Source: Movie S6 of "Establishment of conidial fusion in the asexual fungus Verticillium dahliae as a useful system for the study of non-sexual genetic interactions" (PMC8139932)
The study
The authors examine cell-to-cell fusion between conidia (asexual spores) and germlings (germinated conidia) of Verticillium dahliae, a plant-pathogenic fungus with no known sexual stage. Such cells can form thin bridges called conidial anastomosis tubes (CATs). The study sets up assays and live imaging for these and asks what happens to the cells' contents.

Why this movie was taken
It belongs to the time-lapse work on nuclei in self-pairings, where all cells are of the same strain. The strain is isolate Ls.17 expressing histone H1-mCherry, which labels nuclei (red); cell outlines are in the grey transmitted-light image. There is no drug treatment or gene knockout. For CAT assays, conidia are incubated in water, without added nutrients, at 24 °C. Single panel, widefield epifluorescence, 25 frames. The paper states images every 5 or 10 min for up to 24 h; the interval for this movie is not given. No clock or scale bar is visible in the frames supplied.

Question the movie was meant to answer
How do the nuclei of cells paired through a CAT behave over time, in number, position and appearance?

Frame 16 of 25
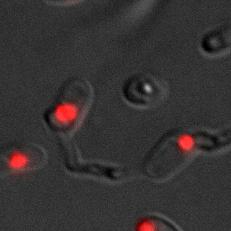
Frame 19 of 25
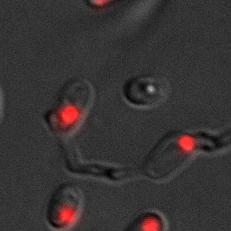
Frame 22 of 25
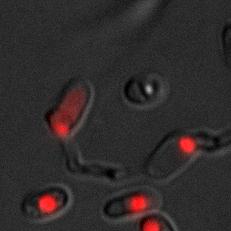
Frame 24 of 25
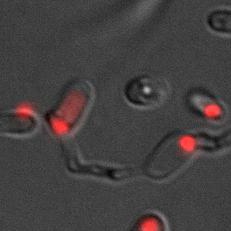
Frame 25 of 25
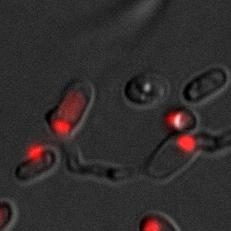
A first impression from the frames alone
The nucleus that vanishes may be the bright, compact one; the hazy one may survive. Seen: in frames 19-21 a bright compact H1 body abuts the clear space at the far end, while a dimmer haze lies toward the bulge and tube. In frame 22 the bright body is gone from that place. The pool fills the space it bordered, and the surviving nucleus lies at the tube end, where the haze was. In frame 23 the survivor is broad and mottled, and in frame 24 it is compact and bright. My earlier notes took the haze as the dying nucleus. Inference: the haze may instead be the second nucleus, out of focus or transiently decondensed, and the nucleus touching the vacuole-like space may be the one destroyed. Compaction and vacuole contact would then mark the victim. The bright body could also simply have moved to the tube end between frames.

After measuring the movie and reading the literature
The compact nucleus, not the hazy one, probably dies
In one of two filmed nuclear breakdowns (Movie S7) the lost nucleus is clearly the compact one beside the vacuole-like space, and in the other (this movie) that reading is likely but hidden by a frame gap and by overlap of the two nuclei; a companion paper already reports that the cell's original nucleus is the one degraded.

The tests that would decide this could not be run: nothing tracks each nucleus across frames 21-22, and no z-stack separates a deeper nucleus from a loosened one. The compaction claim also came out weak in this movie.

A Verticillium dahliae spore normally holds one nucleus. After fusion a second may arrive through the bridge, and one of the two may be destroyed. The question is whether the victim is the bright, compact body by the clear space or the hazy one by the tube.

Seen, in this one cell: haze appears on the tube side in frames 19-21 (13-14k, from 7-8.5k) while the partner cell's nucleus stays steady. In frame 22 the bright body is gone, a flat pool fills the clear space, and one nucleus lies at the tube end. Total signal barely changes, so histone was spread rather than lost.

Fits over every frame resolve a broad tubeward body in frames 19-21 (sigma 7.0-7.4, never above 6.5 in frames 4-17). The far body narrows to 5.5, 5.0 and 4.6, but only the last is below its earlier range (4.9-6.3). The survivor is broad in frames 22-23 and lies nearer the hazy body's last place. This favours the hazy one as survivor, about 0.7. Against it, the bright body could have slid to the tube within one gap, some haze could be leaked histone, and the two bodies cannot be separated in frame 18.

Movie S7 is clearer. The compact nucleus beside the clear space narrows (5.4-6.1 to 4.6-4.8 at three saturation cuts), loses a third of its signal, and becomes a pool there, while a dim, broad nucleus in the tube persists. That is one direct case of two. It differs, since the survivor never enters the conidium, and a third nucleus, bright and broad, survives too. Brightness and contact with the clear space therefore do not mark the victim; the partner nucleus here touches a clear space in frames 5-25 and lives. Movies S2-S4 showed no breakdown in the frames viewed, so they test nothing.

The source paper reports that one nucleus is degraded, without saying which; Fig. 4c omits frames 16-23, and the supplements do not show this experiment. The nearest paper, PMC8385987, states that the recipient's resident nucleus is degraded, with autophagy structures around it. A resident victim fits the entry positions here, if the two did not swap (inferred). What may be left as new is narrowing before breakdown: clear in one event, marginal in the other. Cause and mechanism are untested here.

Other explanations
(a) The hazy nucleus was dissolving and the bright one slid about 16 px to the tube mouth between frames 21 and 22. For: haze appears only in the 3 frames before breakdown; one gap allows the move; frame 24 survivor is bright and compact again (sigma 5.2). Against: haze lies outside the clear space, whose signal falls before frame 22; survivor is broad in 22-23; S7 shows the opposite order without overlap. About 0.25.
(b) Histone leaking from one nucleus, with both nuclei in the bright body. For: by simple masking the haze holds only about 13k and the bright body about 58k, and the body loses about as much as the haze gains between frames 18 and 19 (62.8k to 56.6k; 8.5k to 13.6k). Against: the mask absorbs an overlapping broad body. Cannot be excluded as a contribution; about 0.2. (Does not by itself decide which nucleus dies, so it overlaps with the other readings.)
(c) The hazy nucleus is merely deeper, out of focus. For: widefield; in frame 4 the partner's nucleus looks dim when defocused (19.7k versus 27.6k in frame 5); in S7 the tube nucleus broadens on arrival with no recovery by frame 9. Not excluded, about 0.6 as the reason for the broad shape.
(d) Global focus or display scaling: not supported, steady partner nucleus.

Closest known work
Nearest, opened: PMC8385987, same fungus and assay. Same: the resident nucleus of the recipient cell is degraded, before or after migration, with Atg8 rings around whole nuclei, and atg1/atg8 mutants keep more nuclei. Left as possibly new: narrowing of the victim and a broad partner before breakdown; its passages that I read do not mention these, but its figures and movies were not viewed.
PMC3004950 (opened): Aspergillus oryzae, an apparently intact nucleus in an autophagosome ring, then histone dispersal through the vacuole; nuclei look shrunk in vacuole-like compartments of the atg15 mutant. Differs: no cell fusion.
PMC5937734 (opened): Fusarium oxysporum, a dispersed nucleus beside an intact one, not followed in time.
PMC4383479 (opened): cites resident-nucleus degradation in F. oxysporum; in its own fungus two nuclear types can share a cell.
PMC3271119 (opened): nuclei in fused Colletotrichum germlings stay active.
PMC11335778 (abstract only): autophagosomes surround entire nuclei.

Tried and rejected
Mask-based budget first suggested that the haze was too small to be a nucleus; fits show that the mask hides an overlapping broad body, but leakage is not excluded. My first report quoted the far component only for frames 8-17; fitting all frames showed similar widths in frames 4-6 (4.9, 5.5, 5.5), so the S6 compaction claim is weakened. Free-mass splits are unstable and were dropped as evidence. The first survivor fits held the pool start at s=28; freeing it gives smaller survivor widths and masses. Clear-space contact and brightness were rejected as marks of the victim. One alignment script failed after printing drift and was replaced. No durations are given, because the figure's times imply an uneven interval.

